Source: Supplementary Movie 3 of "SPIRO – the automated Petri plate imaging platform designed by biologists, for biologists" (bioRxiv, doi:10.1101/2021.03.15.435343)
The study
The authors built a low-cost robot that takes time-lapse photos of vertical Petri plates inside growth cabinets, with a brief green LED flash when it is dark. They use it to follow Arabidopsis thaliana seed germination and root growth.

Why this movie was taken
It belongs to a test of how autophagy, light and nutrients bear on germination. Seeds (Col-0 background) lie in a grid on agar, grouped by genotype as labelled above each plate: wild type (WT), autophagy-deficient atg5, atg7 and atg4a/b, and phytochrome-deficient phyA and phyB. Left plate: long day (16 h light, 8 h dark). Right plate: continuous night (cabinet lamps off); genotype order is reversed. The medium is probably half-strength MS without nitrogen (handwritten mark on the left plate; the caption does not say). Plain photographs shown in grey, no fluorescent marker. Clock in hours, 0 to 119 h; 1 cm scale on the plate holders. The frame interval is not stated for this movie.

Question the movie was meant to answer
How do germination and early seedling growth compare between genotypes and between the two light regimes?

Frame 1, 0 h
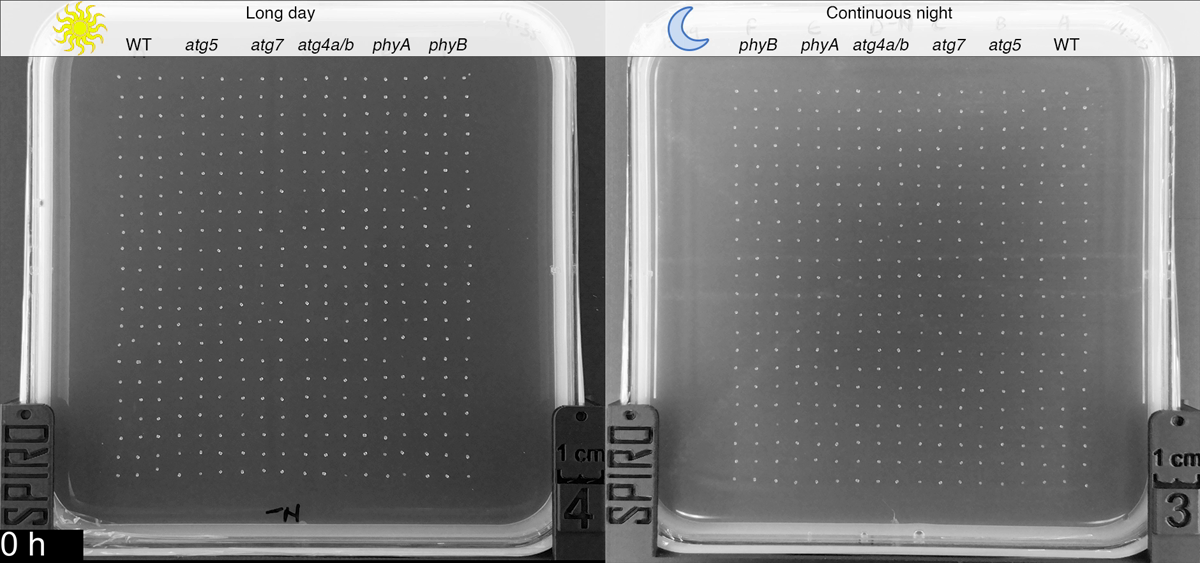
Each dot is a dormant or newly imbibing Arabidopsis seed: an embryo packed with oil and storage protein, enclosed by a thin living endosperm and a dead seed coat. Known biology sets the expected course. Water uptake restarts metabolism, and the balance between abscisic acid, which holds the embryo back, and gibberellin, which promotes growth, decides whether the radicle elongates and the endosperm weakens enough to let it out. Light tips that balance: active phytochrome removes the repressor PIF1 and so raises gibberellin. phyB responds early to red light, while phyA builds up during imbibition and senses very faint light.

The atg5, atg7 and atg4a/b mutants cannot complete autophagosome formation, so they test whether recycling of cell contents supports germination and the seedling that follows, especially if the medium does lack nitrogen and seed reserves must supply it. Darkness adds a second demand, because without photosynthesis the seedling lives on those reserves alone. Light received during plating, and possibly the green flash, could still give the dark seeds some phytochrome signal.

At 0 h no radicle has emerged in any genotype on either plate; the close-up of WT, atg5 and atg7 shows only compact seeds. Imbibition has probably begun, but this resolution cannot show it.

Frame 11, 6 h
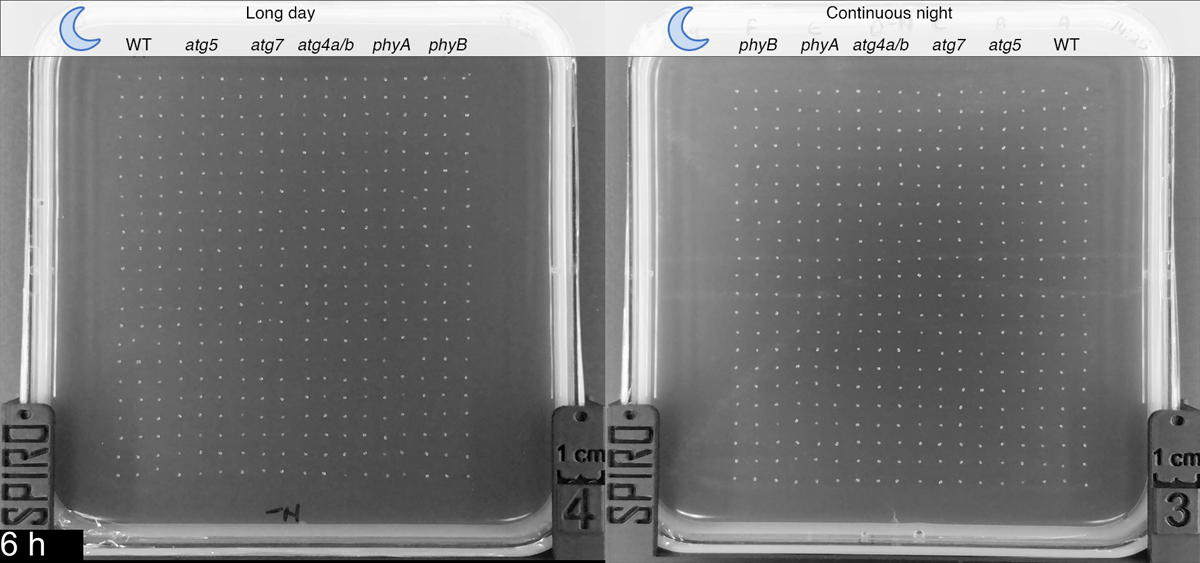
The seeds of every genotype are still in the preparatory stage before germination: no radicle breaks a seed coat on either plate. That tells us only that the growth step has not begun, not that the embryos are idle. In other work on Arabidopsis, the first hours of imbibition are spent rehydrating cells, repairing DNA and mitochondria, translating stored mRNAs and breaking down abscisic acid, with embryo cell elongation coming later.

The one real change is in the environment. The long-day seeds have passed from day into their first night after only about 4 to 6 h of recorded light; their fainter look comes from the switch to flash illumination. Known phytochrome biology suggests this light was enough to activate phyB and start PIF1 removal and gibberellin synthesis in the wild type, and that part of the signal will outlast dusk. The continuous-night seeds have lacked that cabinet light, but any resulting difference in hormones is still hidden, as is any effect of lost autophagy.

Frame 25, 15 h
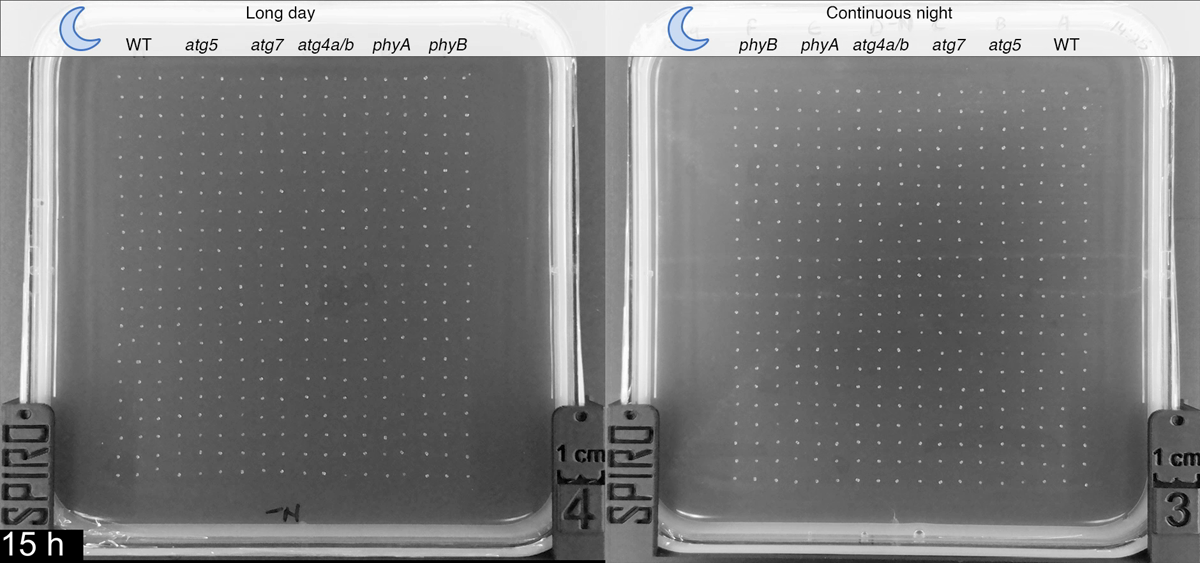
The embryos of all six genotypes remain enclosed under both light regimes: every seed is still a compact dot with no radicle, and nothing beyond frame-to-frame flicker separates 15 h from 6 h. The seeds are probably in the plateau of water uptake, when gibberellin-driven changes prepare embryo cells to elongate and the endosperm to loosen around the root tip. An early crack in the seed coat would be too small to see here.

Both plates have been dark throughout, so the long-day seeds have depended on phytochrome signalling set up before dusk. Known biology says active phyB slowly reverts in darkness, while phyA accumulates in imbibed wild-type seeds, increasing their sensitivity to the next light. The dark spell has already lasted about the nominal 8 h, so dawn should be near.

Without any emergence, neither light nor autophagy can yet be credited with an effect; reserve recycling should matter more once seedlings grow.

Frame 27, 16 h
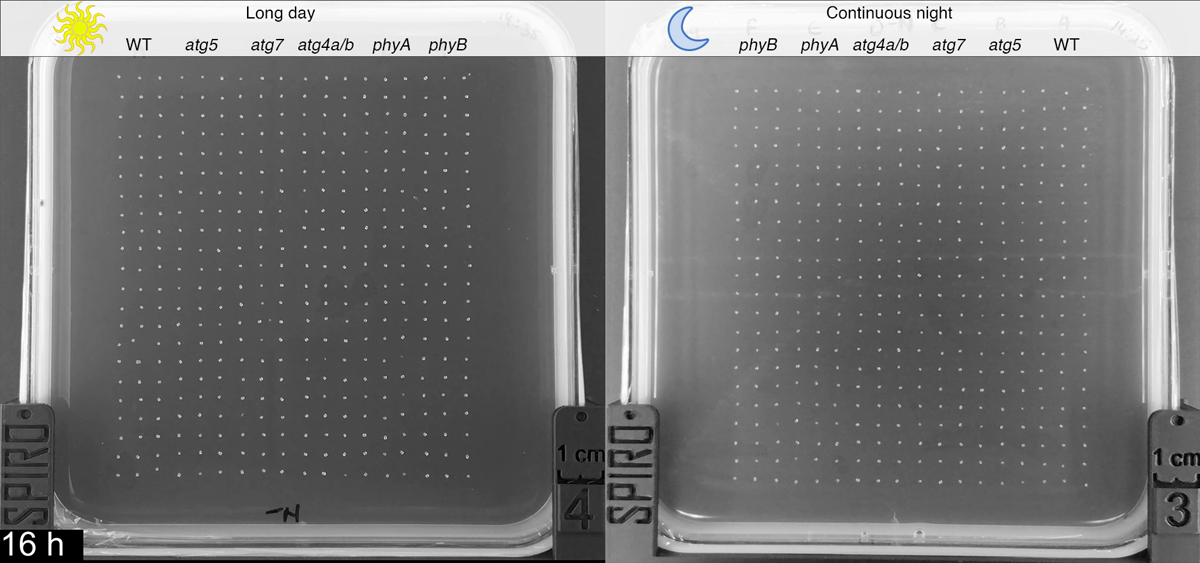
The long-day seeds have reached their first dawn, and light can now act on embryos that have been imbibing for about 16 h. By the clock their night lasted at least 9 h, slightly more than the nominal 8 h my last note assumed. No radicle has emerged in any genotype on either plate. The crisper look of the long-day seeds comes from the switch to cabinet lighting, not from swelling.

From other work, this light should convert phytochrome back to its active form, renewing PIF1 removal and gibberellin synthesis. In wild type and the atg mutants, phyA built up overnight can respond strongly before light degrades it. The phyB seeds probably rely more on that phyA, and the phyA seeds on phyB. The continuous-night seeds miss this second stimulus, so the two regimes should now diverge further in hormone balance, though growth has yet to show it.

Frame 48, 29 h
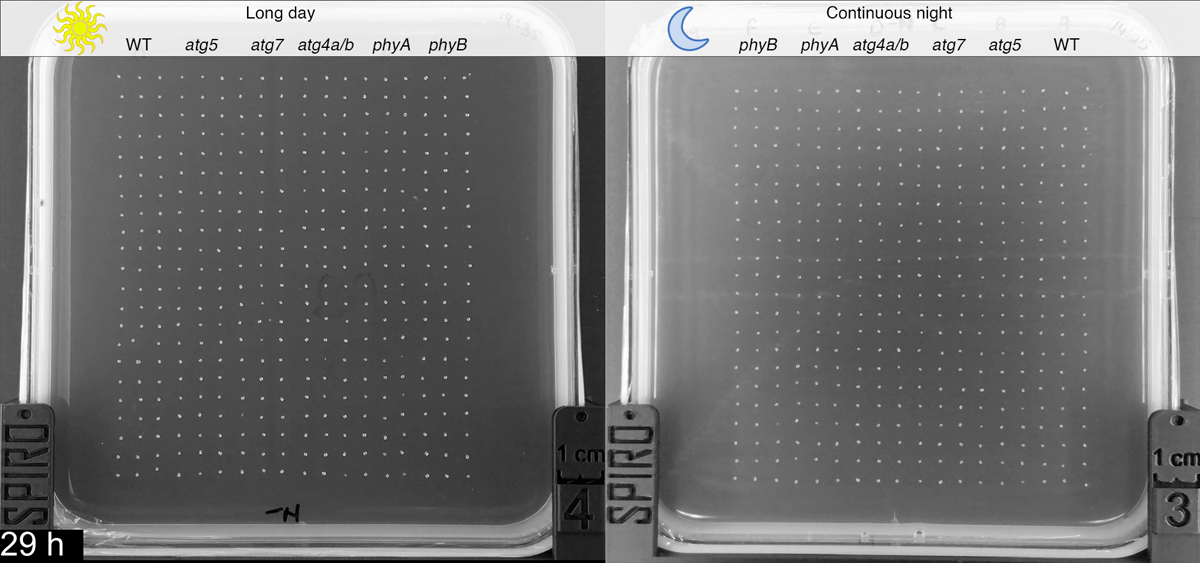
Thirteen hours of continuous day have not yet produced visible germination. The long-day embryos of all six genotypes are still enclosed at 29 h, including the atg4a/b, phyA and phyB seeds in the close-up, and so are the continuous-night embryos. Small brightness differences between neighbouring moments do not build into a growing root.

This is not a sign of failure. In other work, well-imbibed Col-0 seeds often split the seed coat at around one to one and a half days, and the radicle pierces the endosperm some hours later. The long-day embryos are probably close to that step, with gibberellin-induced expansins and other wall-modifying enzymes loosening the endosperm cap while cells between radicle and hypocotyl begin to elongate. Seeds span only a few pixels, so a split coat or a radicle tip of a few tenths of a millimetre would escape notice.

Losing autophagy or one phytochrome has therefore neither visibly advanced nor delayed emergence so far; wild type itself has yet to set the reference time.

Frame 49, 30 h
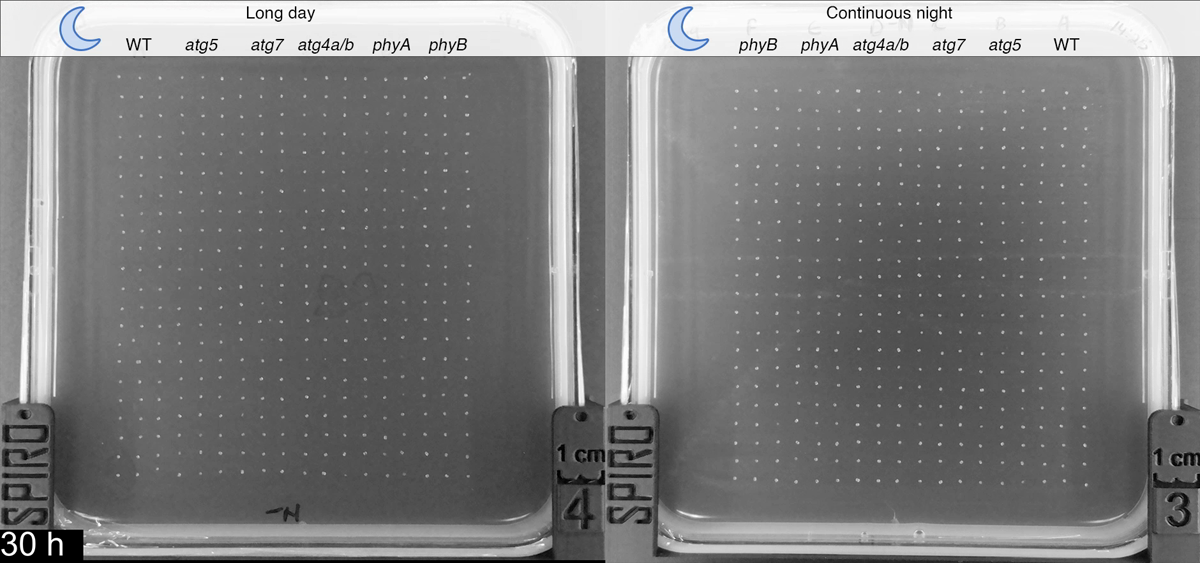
The long-day embryos enter their second night still enclosed. No radicle shows in any genotype on either plate at 30 h, and the softer look of the long-day seeds, including WT, atg5 and atg7, comes from the switch to flash lighting.

This dusk comes at a different stage from the first, because these seeds now have a second, much longer light period behind them. By the clock it lasted about 13 to 15 h, a little under the nominal 16 h. In other work, phytochrome-driven gibberellin synthesis and the gene expression it sets off outlast the light, and seeds past a certain point no longer need it to finish germinating. Many long-day embryos have probably passed that point, so radicles could emerge in the dark from stored reserves. PIF1 may build up again, but probably too late to hold them back.

The continuous-night embryos also look unchanged, so genotype and light effects remain unresolved.

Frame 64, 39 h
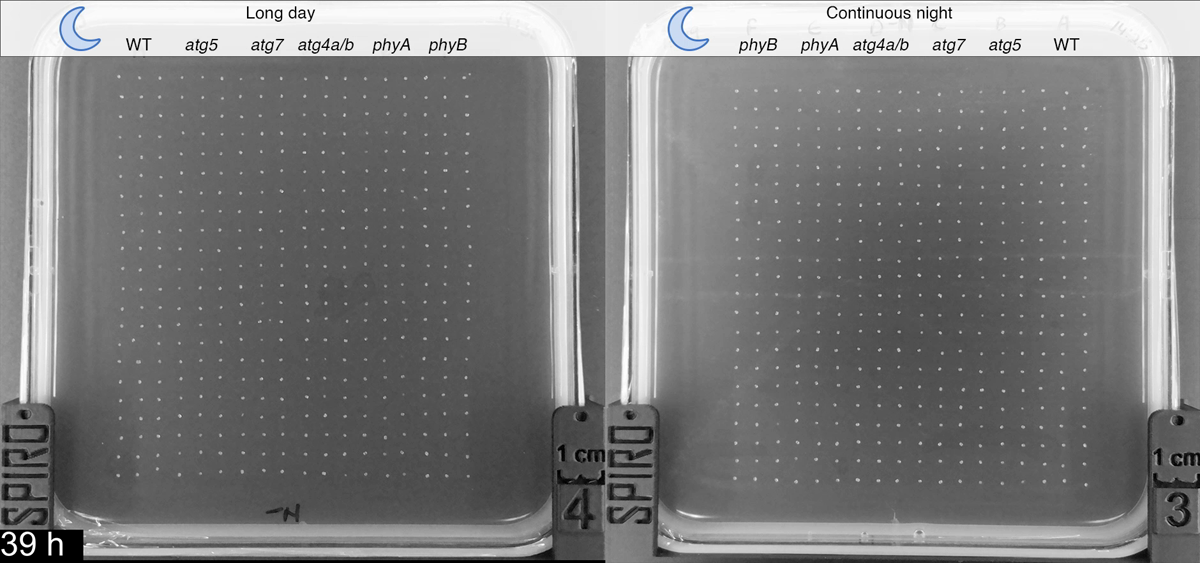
The long-day embryos spend their second night without a visible radicle, but the first germination of the movie begins in continuous night. One dark atg7 seed near the centre of its plate starts to lengthen from about 36 h and by 39 h carries a tiny blunt radicle, a few tenths of a millimetre long. An embryo without autophagy and without cabinet light can therefore complete germination, and do so before any wild-type seed. One seed says nothing about the genotype's average. From 30 to 39 h every long-day seed and all the other dark seeds stay compact.

Because wild type is waiting too, the general holdup cannot be blamed on lost autophagy or a missing phytochrome. A shared brake is more likely, perhaps residual dormancy. If the medium does lack nitrogen, it may contribute: in other work, nitrate acts through the transcription factor NLP8 to switch on CYP707A2, which breaks down abscisic acid (PMC5064020). Without external nitrate, seeds would rely on what they stored.

The long-day plate has now been dark for at least 9 h by the clock, so its next dawn is probably close.

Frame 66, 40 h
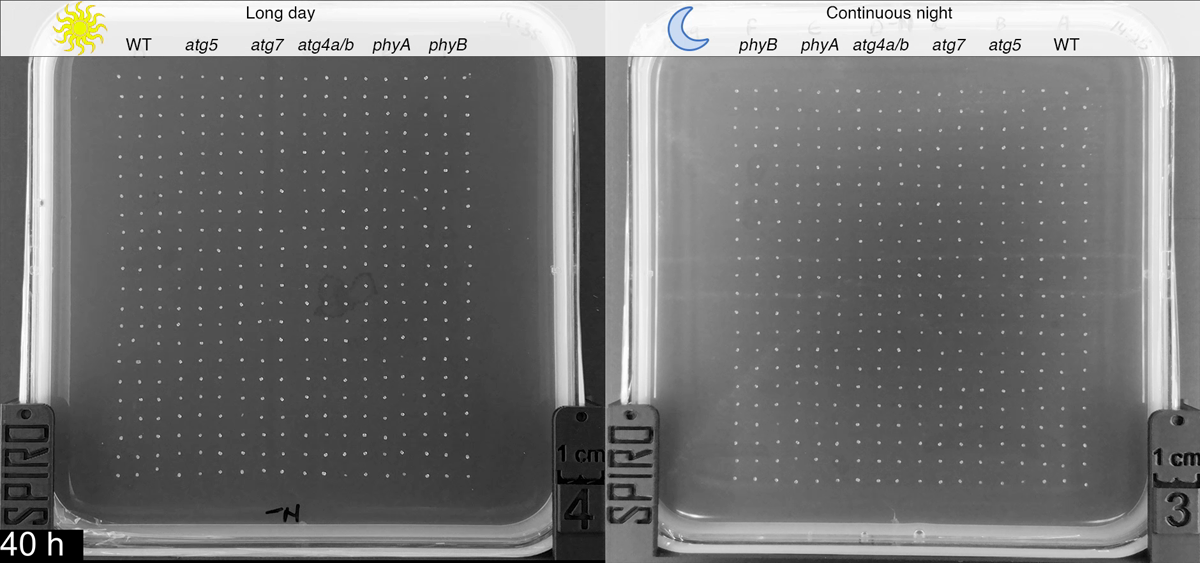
The long-day embryos meet their second recorded dawn at 40 h, still enclosed in all six genotypes. The phyA and phyB seeds seen close up have the same compact outlines as at 39 h, and their sharper look comes from the return of cabinet lighting. In continuous night the one atg7 seed that had begun to protrude now has an unmistakable radicle of about half a millimetre, turning downward, while all other dark embryos remain enclosed.

This dawn comes 24 h after the first, so the long-day seeds have now had a full light-dark cycle. In other work, imbibition starts the embryo's circadian clock and such cycles entrain it; the dark seeds get no comparable dawn cue, apart from whatever the flash provides.

Light's role is probably shifting. Embryos already committed to germinate need no further phytochrome signal, whereas any still held by abscisic acid could get another push toward gibberellin synthesis. Once seedlings emerge, the same light should favour greening and short hypocotyls, and darkness elongation on reserves. With a single radicle out, the genotypes still cannot be ranked.

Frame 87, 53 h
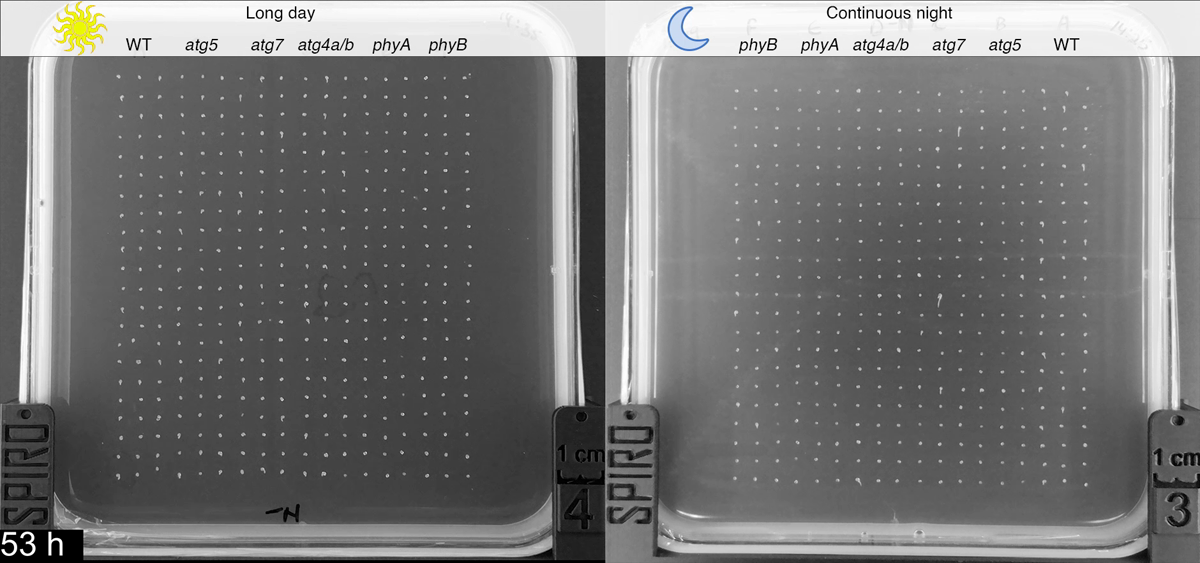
Germination now spreads beyond the single early seed: in a small number of seeds embryo growth overcomes the endosperm and the radicle pushes out. The first dark atg7 seedling lengthens steadily through the interval, to roughly 3 mm, seed included, by 53 h. A second dark atg7 seed follows by about 46 h, then a few dark WT seeds and an occasional seed of other lines from about 51 h. In long day, short projections appear from about 50 h in WT and the atg lines; the phyA and phyB seeds there still look compact.

Autophagy is therefore not essential for radicle emergence, which probably runs on stored oil and protein through other breakdown routes. Cabinet light during the recording is not essential either. In other work, Columbia seeds given far-red and no white light hardly germinated in darkness (PMC4147998), so the dark seeds here probably received an effective light signal during plating or from the flash. The compact phyA and phyB seeds fit weaker phytochrome-driven gibberellin signalling, but seed-batch differences could also explain them. Too few seeds have emerged to rank genotypes or regimes.

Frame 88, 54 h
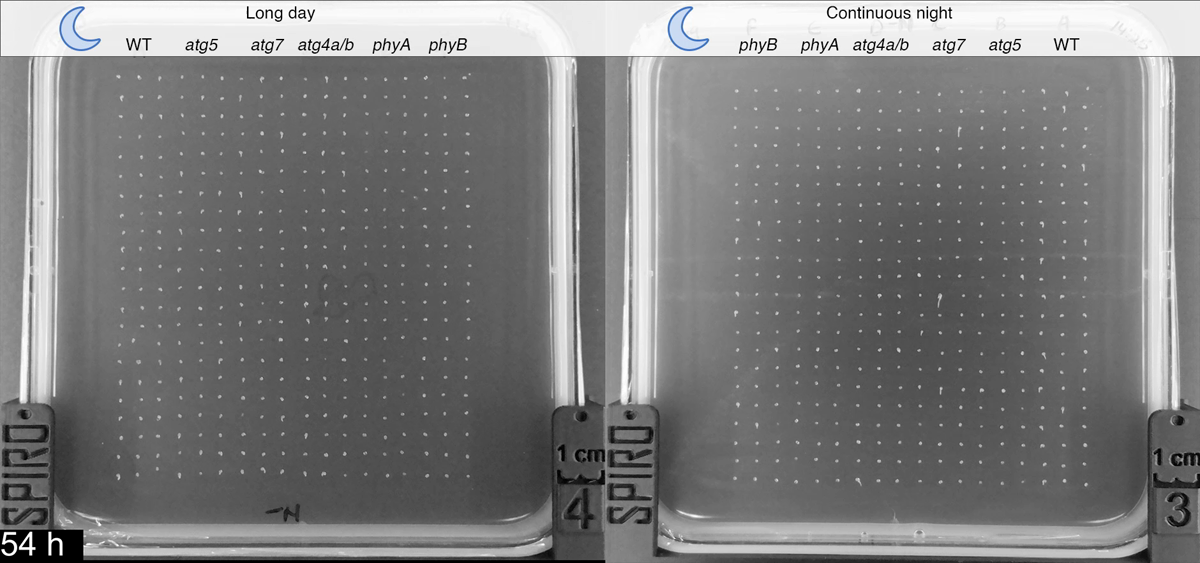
The long-day plate enters its third night just as the first embryos are pushing their radicles out, so the earliest root growth there will take place in darkness. At this stage that should cost little. The cotyledons are probably still inside the seed coat with hardly any photosynthetic capacity, and radicle growth draws on stored oil and protein, as it already does in the continuous-night seedlings. Dusk falls 24 h after the previous one, which confirms a steady daily cycle.

This short step adds no clear new emergence in long day. The short projections in WT and the atg lines persist, and the phyA and phyB seeds in the close-up remain compact; their duller look comes from flash lighting. In continuous night the longest atg7 seedling keeps extending, by about 0.2 mm, in line with its steady growth before, and a few more WT seeds reach a visible radicle.

The coming night is informative: any phyA or phyB seed that emerges during it was probably already committed by earlier light or hormone signals, making these mutants delayed rather than blocked.

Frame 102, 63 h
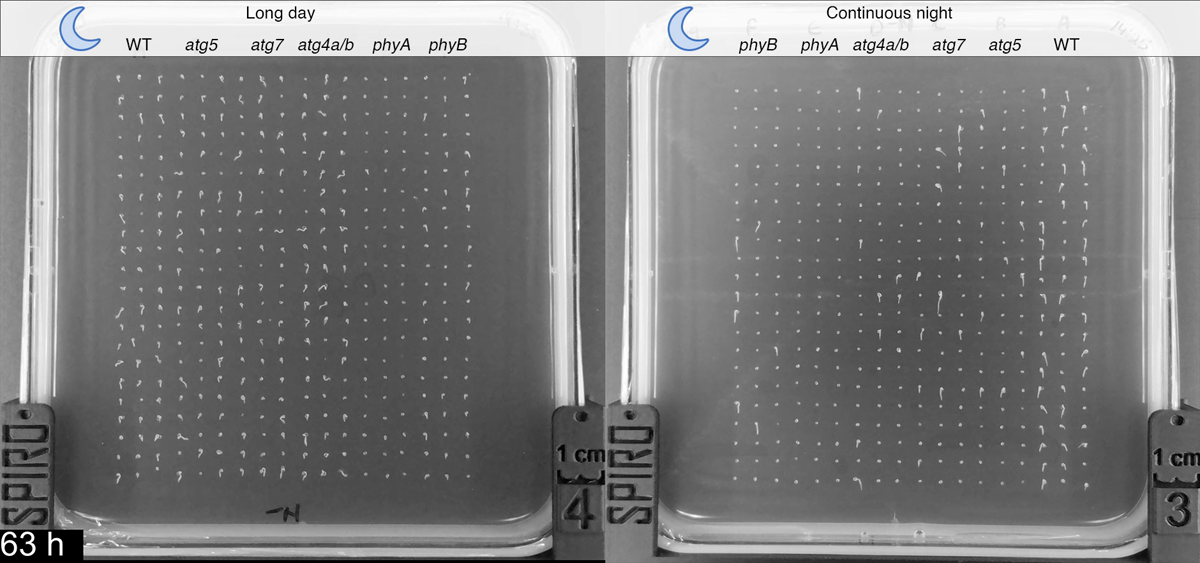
Germination has become general in several genotypes, and the long-day seeds did it during their night. Between 54 and 63 h, roughly half or more of the WT, atg5, atg7 and atg4a/b radicles emerged without cabinet light, so these embryos were already committed and are growing on stored reserves. WT and the three atg lines emerge together, so lost autophagy does not delay this step in long day. About a quarter of the phyB seeds also emerged, while nearly all phyA seeds stay compact.

In continuous night WT leads clearly: about two thirds of its seeds have a radicle, against roughly one seventh to one fifth of each atg line, about one eighth of phyB, mostly in its outer column, and no clear phyA. Darkness may therefore expose a need for autophagy that long day masks, but phyB shares the deficit. The phyA result fits phyA sensing the faint flash, but phyA also lags in long day, where phyB should compensate, so seed-batch dormancy remains a rival explanation.

The dark seedlings already out are alike, about 2.5 to 3 mm long in WT, atg and phyB, and point downward. Long-day seedlings are slightly shorter, about 2 mm, and bend in varied directions, so gravity has not yet aligned them. Hypocotyl and root cannot be separated yet.

